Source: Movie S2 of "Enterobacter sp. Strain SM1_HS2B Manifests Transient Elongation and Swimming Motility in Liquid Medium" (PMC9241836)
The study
The authors grow HS2B, a hyperswarming strain derived from the mouse-gut isolate Enterobacter sp. SM1 by serial passage from the swarm edge on soft agar. They repeatedly dilute it into fresh LB broth at 37°C, and follow cell length and motility under the microscope.

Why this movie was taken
It is part of the description of how individual long cells behave in liquid medium. A drop of culture is sealed between a slide and a cover slip and imaged by phase contrast on an inverted microscope; there is no fluorescent marker and no applied stress. Single panel, one fixed field, with at least two long cells in view at the start. The clock printed top left runs from 0.000 to 7.425 s over 56 frames, about 0.135 s apart; the video plays in real time. Scale bar 50 µm. The hour of growth at which this sample was taken is not stated.

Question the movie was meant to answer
How does a single long cell move over several seconds, and does its type of motion or its speed vary over that time?

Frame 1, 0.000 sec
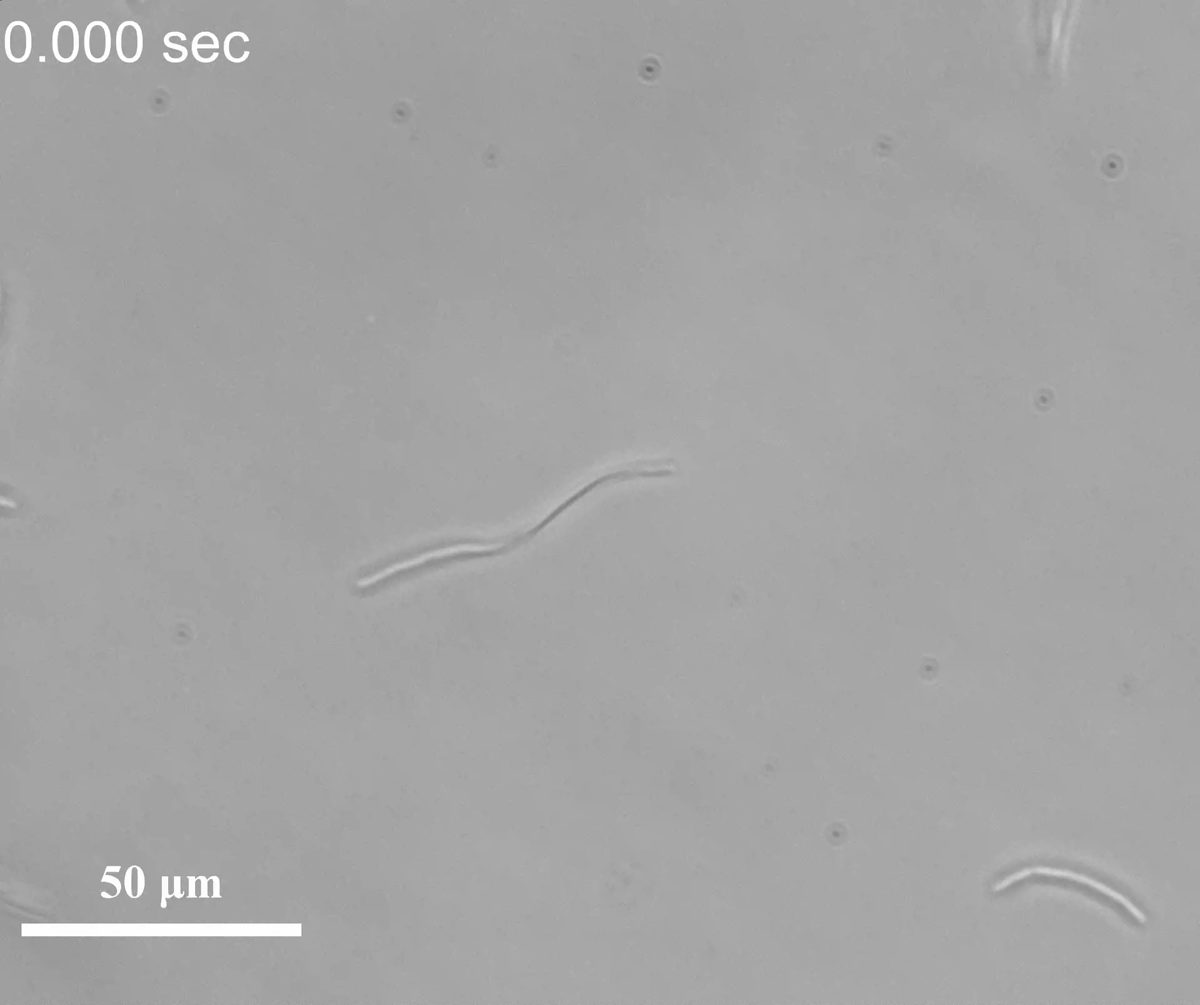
The cells being filmed are Enterobacter HS2B filaments, which have kept growing without completing division. The central cell runs about 60-65 µm along its contour and its neighbour about 30 µm, against the few micrometres usual for a dividing enteric rod. No constriction is evident at this resolution, though phase contrast cannot show whether septa or segregated nucleoids lie inside.

In related enteric bacteria, filaments carry many peritrichous flagella along their sides. Each is a helical filament turned by a proton-driven rotary motor, and counterclockwise rotation gathers flagella into bundles that push the cell, while clockwise switching loosens them. A short cell typically runs and tumbles. A filament this long has much greater drag and probably several bundles, so its motion should depend on whether they pull together. The flagella are not visible here, so their action must be read from the body.

The central cell is bent into a shallow S, and its contrast reverses partway along, so one half probably lies at a different depth from the other: the body is likely curved in three dimensions. The neighbour is a simple arc. Such bends could be grown into the wall or imposed by flagellar load and drag. One frame shows neither speed nor direction; the coming seconds will test whether the cell swims, rolls or turns, and how steadily.

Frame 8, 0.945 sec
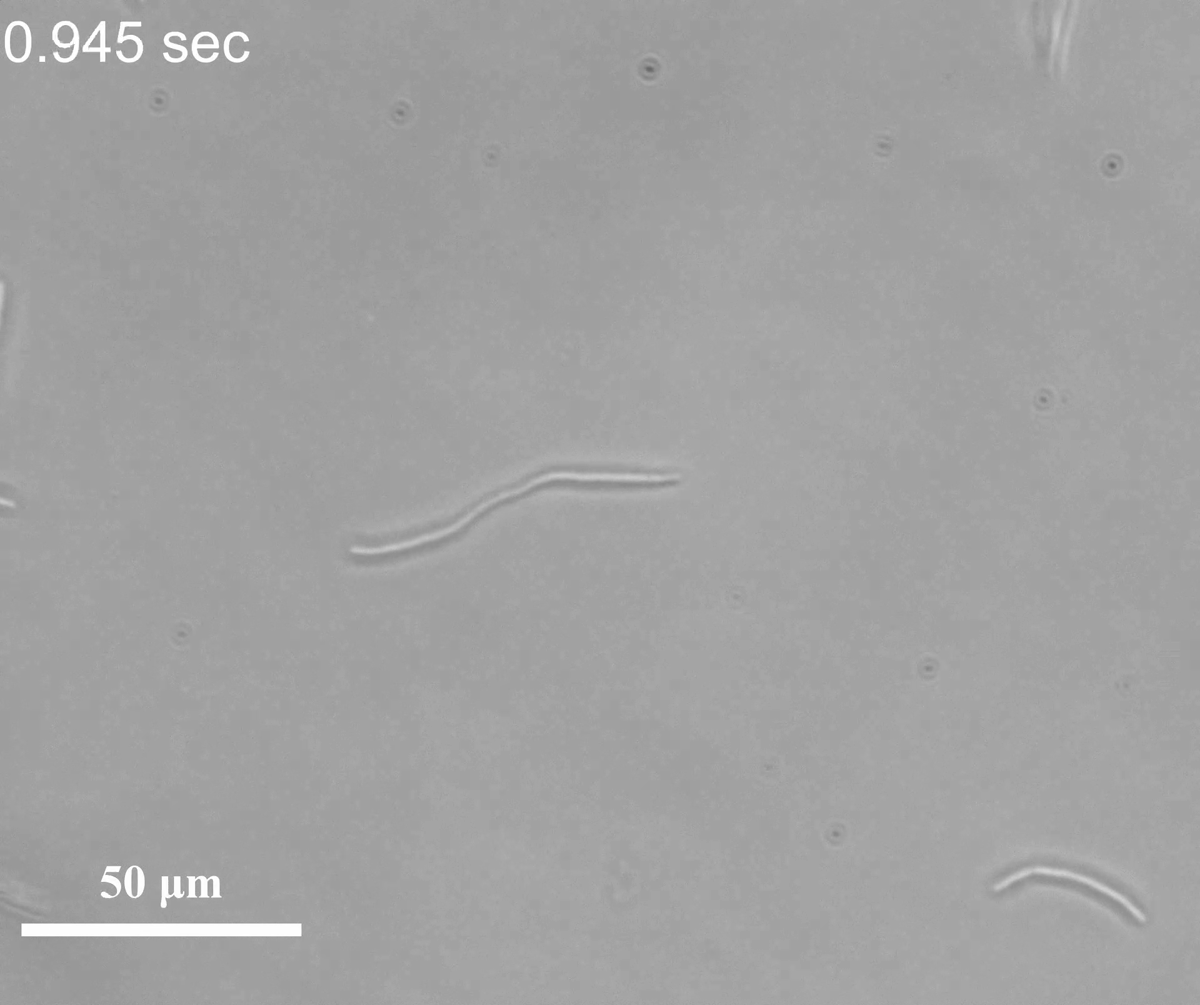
The filament is rolling about its long axis almost in place, not yet swimming, and the roll is slowing at the end of this interval. Its bends and defocused stretch shift along the body and recur after about 0.68 s: the shape at 0.675 s resembles that at 0.000, and 0.810 resembles 0.135. A curved body turning in three dimensions would do this, at roughly 1.5 turns per second if each recurrence is one full turn. The present shape should then match 0.270 s, but it falls short: the trailing tip was already kinked and defocused then and is still straight and bright now. Over the last 0.135 s the roll has advanced only about half its usual step.

Bacteria of this kind have no internal bending motor, so the torque probably comes from flagella: as they spin, the body counter-rotates. At matching phases the ends have moved only a few micrometres, with a slight tilt. Thrust from separate bundles may be cancelling, or drag near the glass may be limiting progress; the frames cannot decide. The neighbouring filament keeps its position and shape, so bulk flow is an unlikely cause; that cell may be inactive or stuck.

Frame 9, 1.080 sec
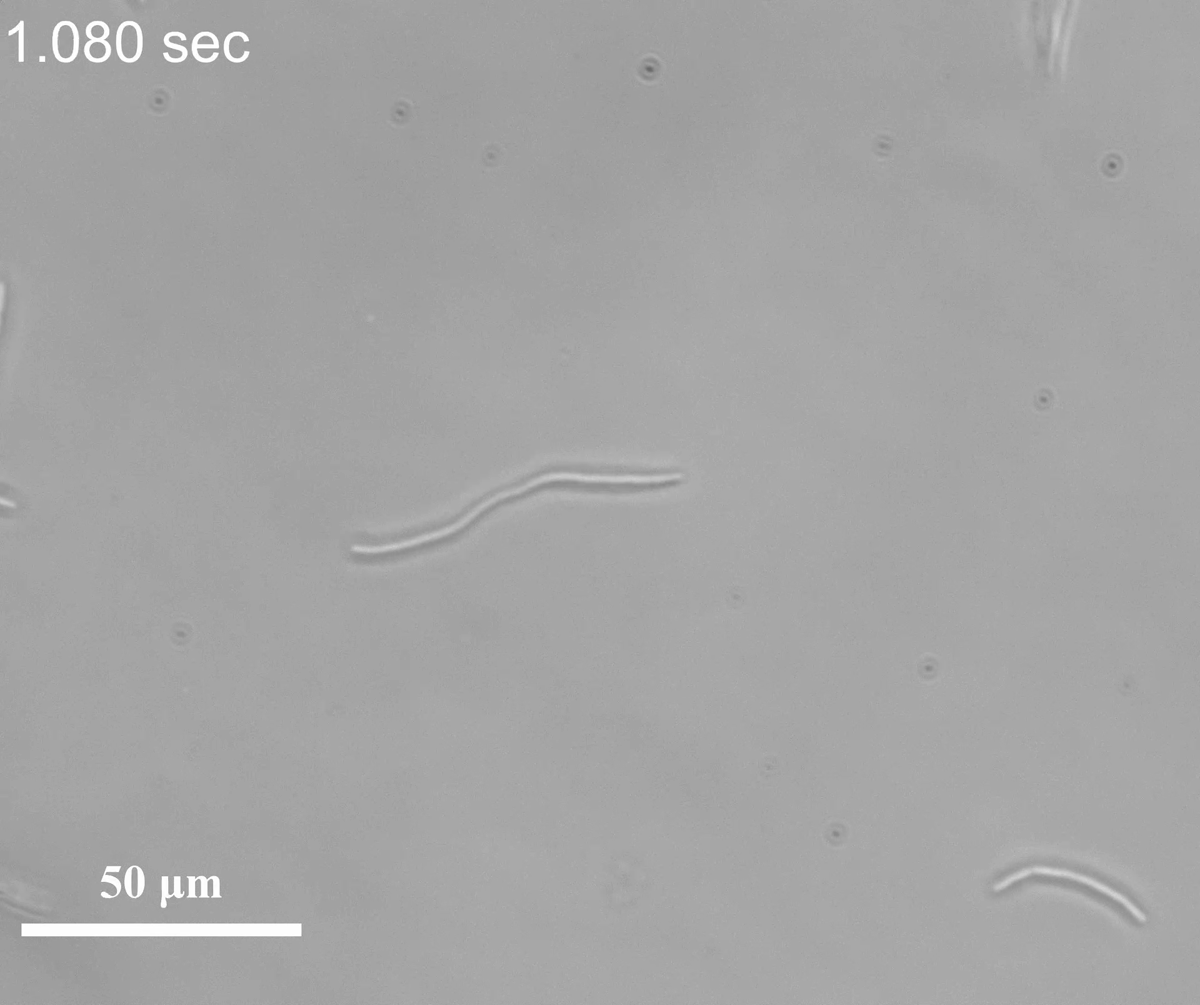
The filament has nearly stopped rolling: over this 0.135 s it keeps almost the same bends, and the defocus along its body changes little. A steady 1.5 turns per second would have carried it through about a fifth of a turn. In-plane bends alone could look alike on either side of a symmetric phase, but the depth-dependent contrast should then have changed too. The slowing seen in the previous interval has therefore probably run on to a near stop.

Both ends have shifted by only about 0.5 µm, close to the measurement limit, so the cell has not exchanged rolling for swimming. Some bundles may have briefly loosened as motors switched, opposing torques may be balancing, or part of the body may be catching on the glass. One interval cannot separate these, or show whether the pause will last. The neighbouring filament remains still.

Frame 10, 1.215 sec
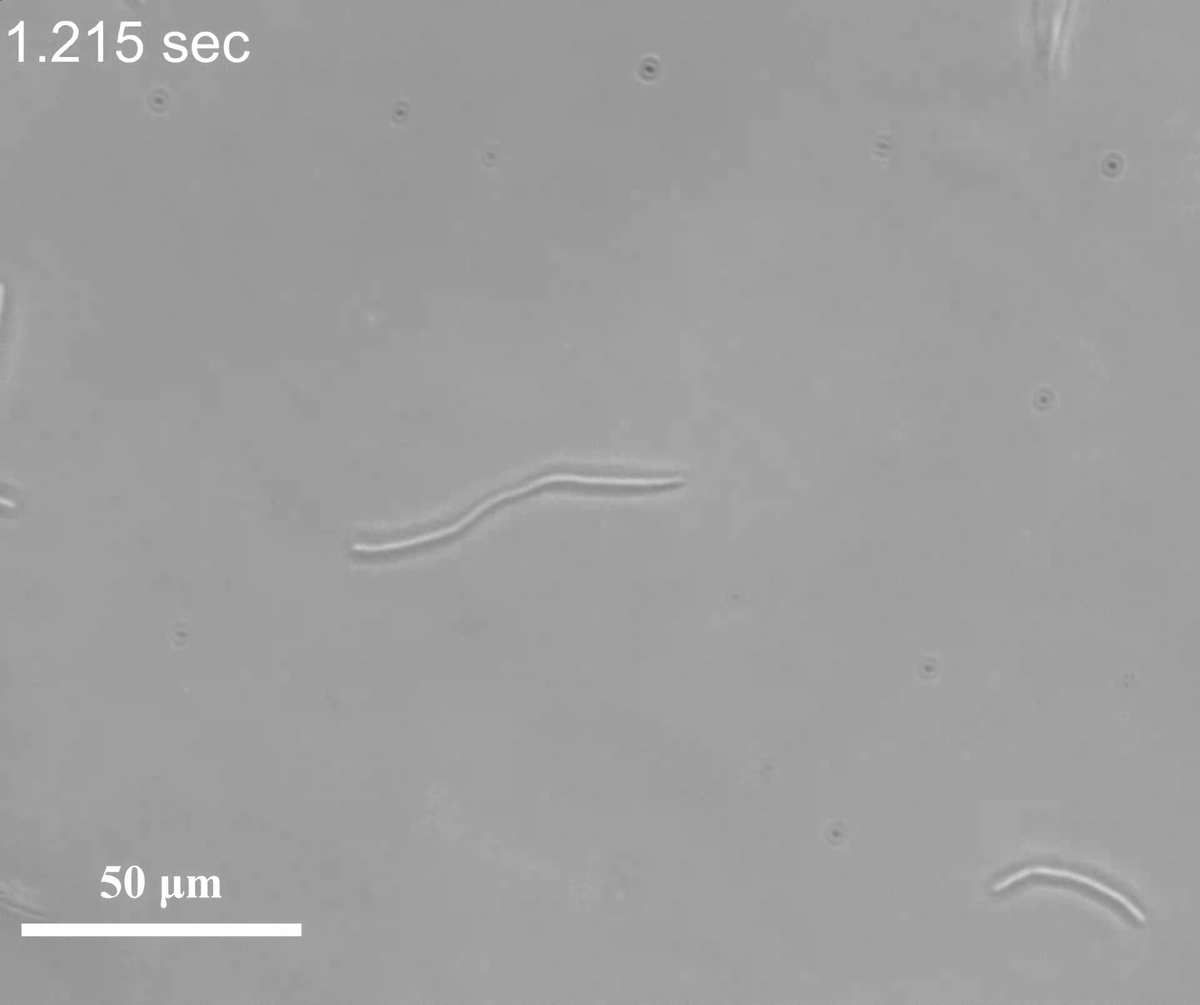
The filament remains paused: it keeps the same bends for a second interval, and its ends shift by less than about 1 µm, with neither a new roll nor net swimming. At the earlier average rate it would have turned about 0.4 of a revolution since 0.945 s, so the case for an uneven, interrupted roll is stronger.

In filamentous *E. coli*, widely separated motors switch largely independently, so all the flagella loosening together for this long seems less likely than opposing bundles in balance or a body held against the glass. Nearly the whole cell now looks similarly focused, which would fit it lying flat near a surface, but contact is not shown.

A wall bent only by load should spring back within milliseconds once that load drops. The unchanged shape therefore suggests either grown-in bends or forces that still hold them. The neighbouring filament is also unchanged.

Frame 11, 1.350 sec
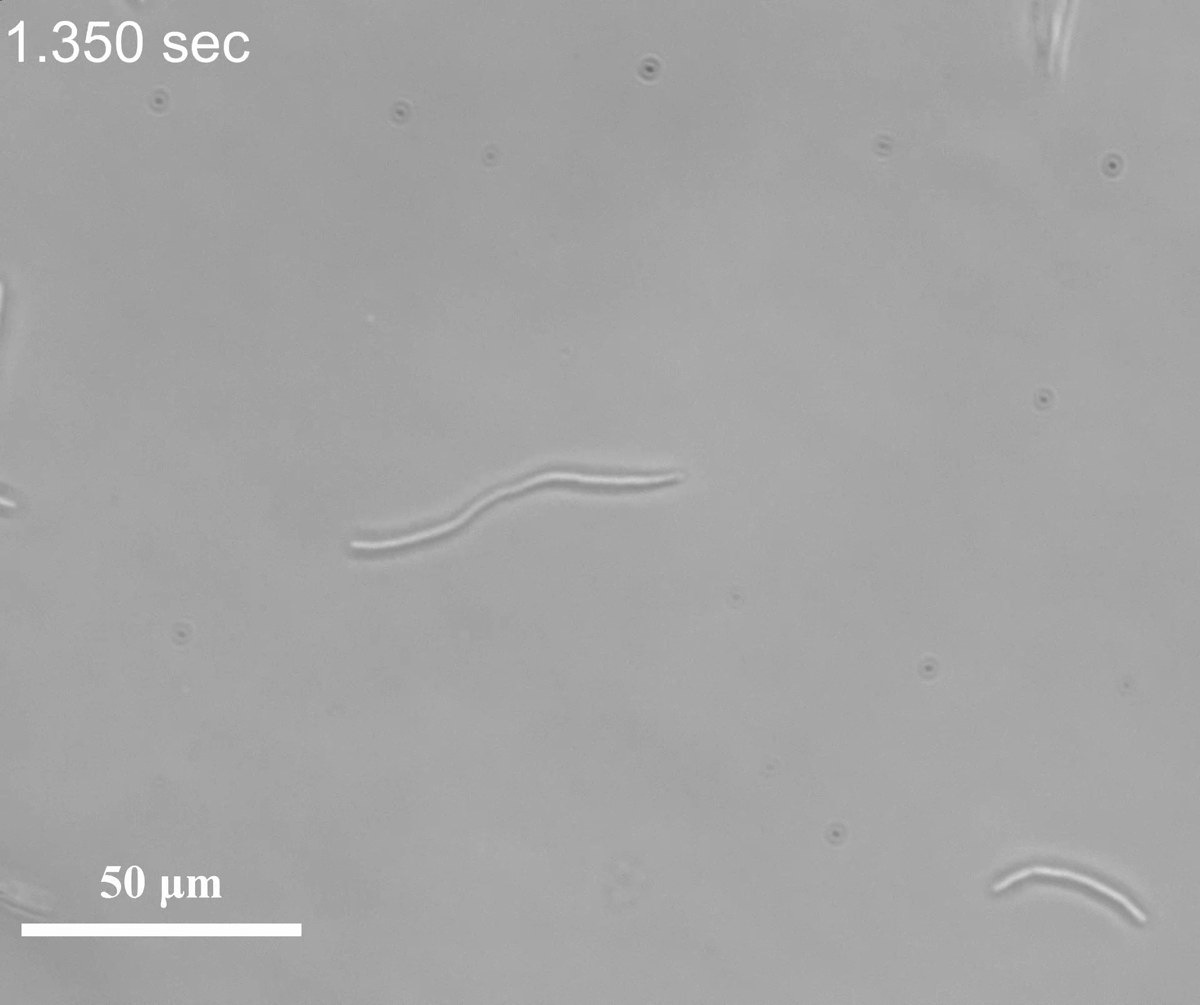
The filament stays paused for a third interval, now about 0.4 s. It keeps the same S-shaped bends and nearly uniform focus, where the earlier average roll would have carried it through about 0.6 of a turn and put the bends in a clearly different phase. A roll locked to the frame spacing could mimic stillness, but it would have to hold that rate throughout.

Both ends have moved sideways by only about 0.5-1 µm in the same direction, while the middle has barely moved. This is close to the measurement limit, and could be slight rocking or flexing, perhaps with the middle resting on the glass. It is not propulsion along the cell axis.

A pause this long fits balanced bundles or surface drag better than a brief motor switch, but inactive flagella cannot be excluded. The neighbouring filament is unchanged.

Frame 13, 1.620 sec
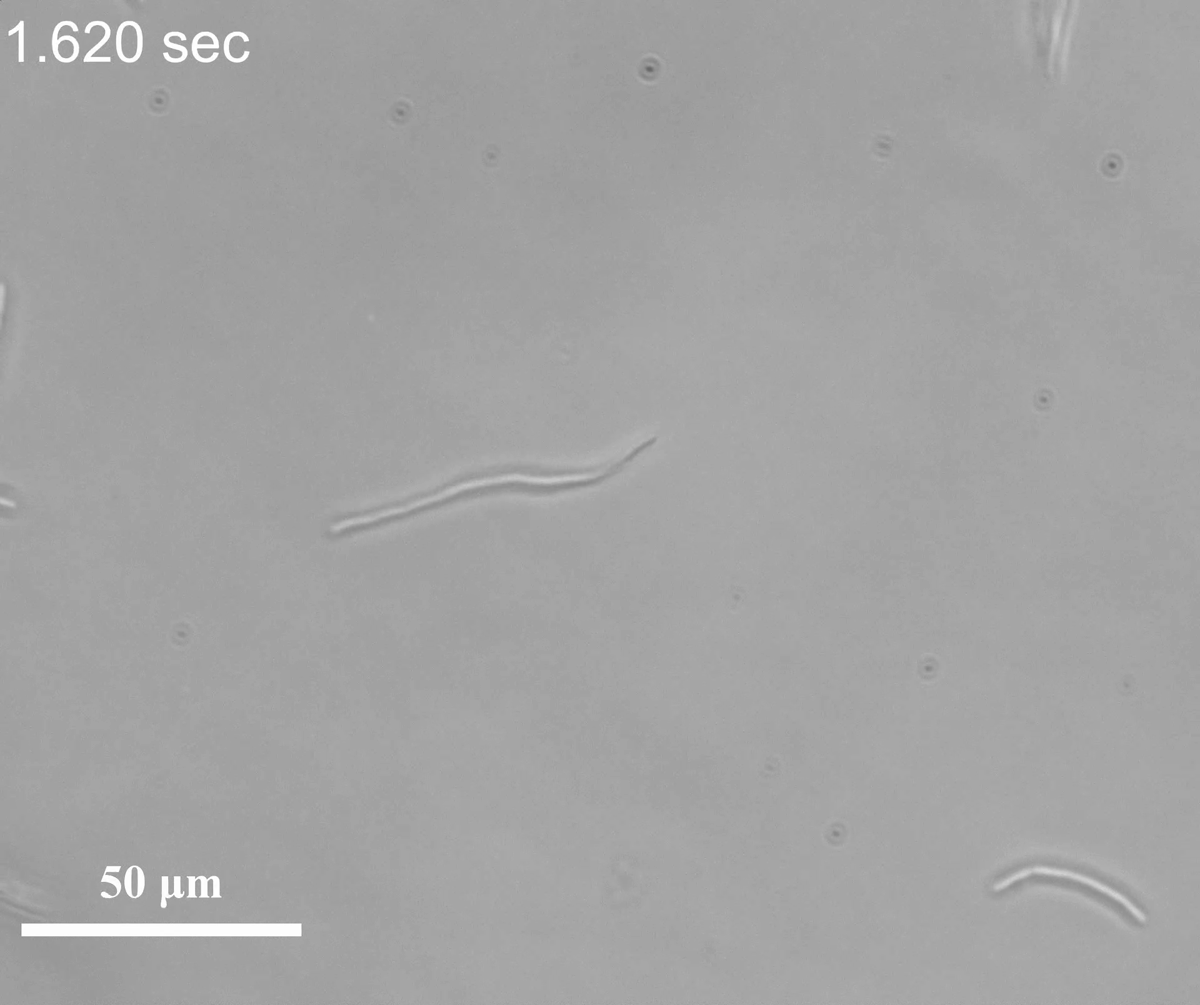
The filament has ended its pause: its bends begin shifting again by 1.485 s and it starts to move lengthwise. Both ends travel the same way along the cell axis, by only about 3 µm in 0.27 s, roughly 10-13 µm/s, with a probably faster second step as the roll also picks up. Their separation barely changes, so this is displacement rather than shortening, and the still neighbour argues against flow.

The body also moves sideways, by about 3 µm at the leading end and 7-8 µm at the trailing end, so part of this first motion is a swing rather than swimming. The trailing end's last 10-12 µm kink and lose the bright contrast of the rest, so that tip has probably moved to another depth. The leading half straightens while the main crest shifts forward along the body. Renewed rolling of a three-dimensionally curved cell could produce all this, though flexing may add to it.

Flagellar thrust is now probably unbalanced in one direction, whether because opposing bundles reorganised or because the body came free of the glass. The motion rules out permanent anchoring and makes lasting flagellar inactivity unlikely.

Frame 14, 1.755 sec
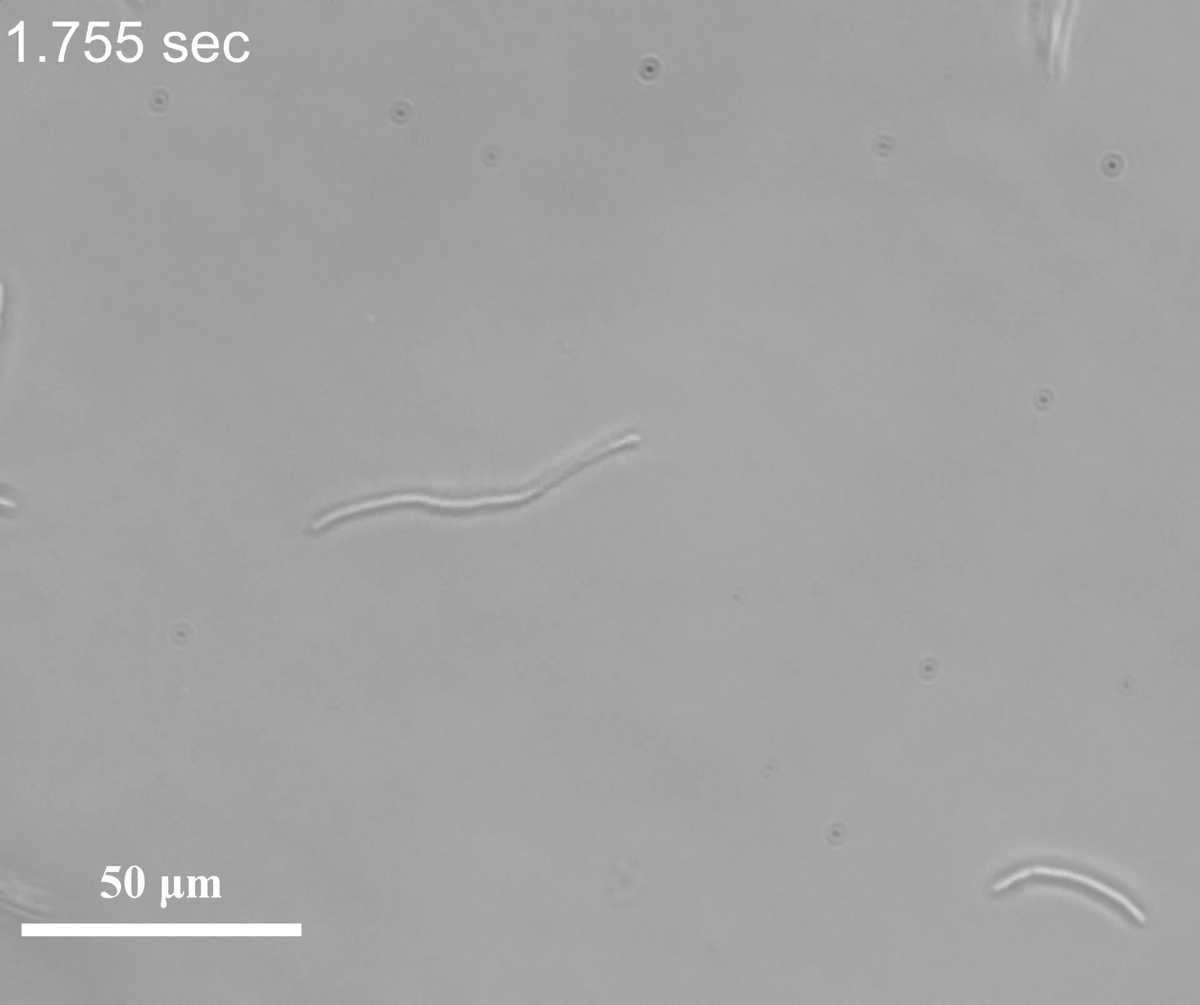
The filament keeps swimming in the same direction while rolling, and it has sped up: both ends advance about 3 µm along the cell axis in 0.135 s, or roughly 20 µm/s, nearly twice the average as it left the pause. Their separation barely changes. Thrust has therefore stayed unbalanced rather than slipping back into the earlier stalemate, and the roll has quickened along with the advance.

The bends travel faster than the cell. The main crest runs about 15-17 µm toward the leading end relative to the body, and the defocused stretch follows it inward, letting the trailing tip regain bright contrast. Bend and depth moving together favour rolling of a roughly helical body over planar flexing.

At this scale viscosity dominates, and a helical wave running forward would on its own tend to push the cell backward. If sampling has not disguised the wave's direction, the body is probably not corkscrewing itself ahead. Flagellar bundles more likely supply the thrust, with body roll balancing their torque. The neighbouring filament remains still.

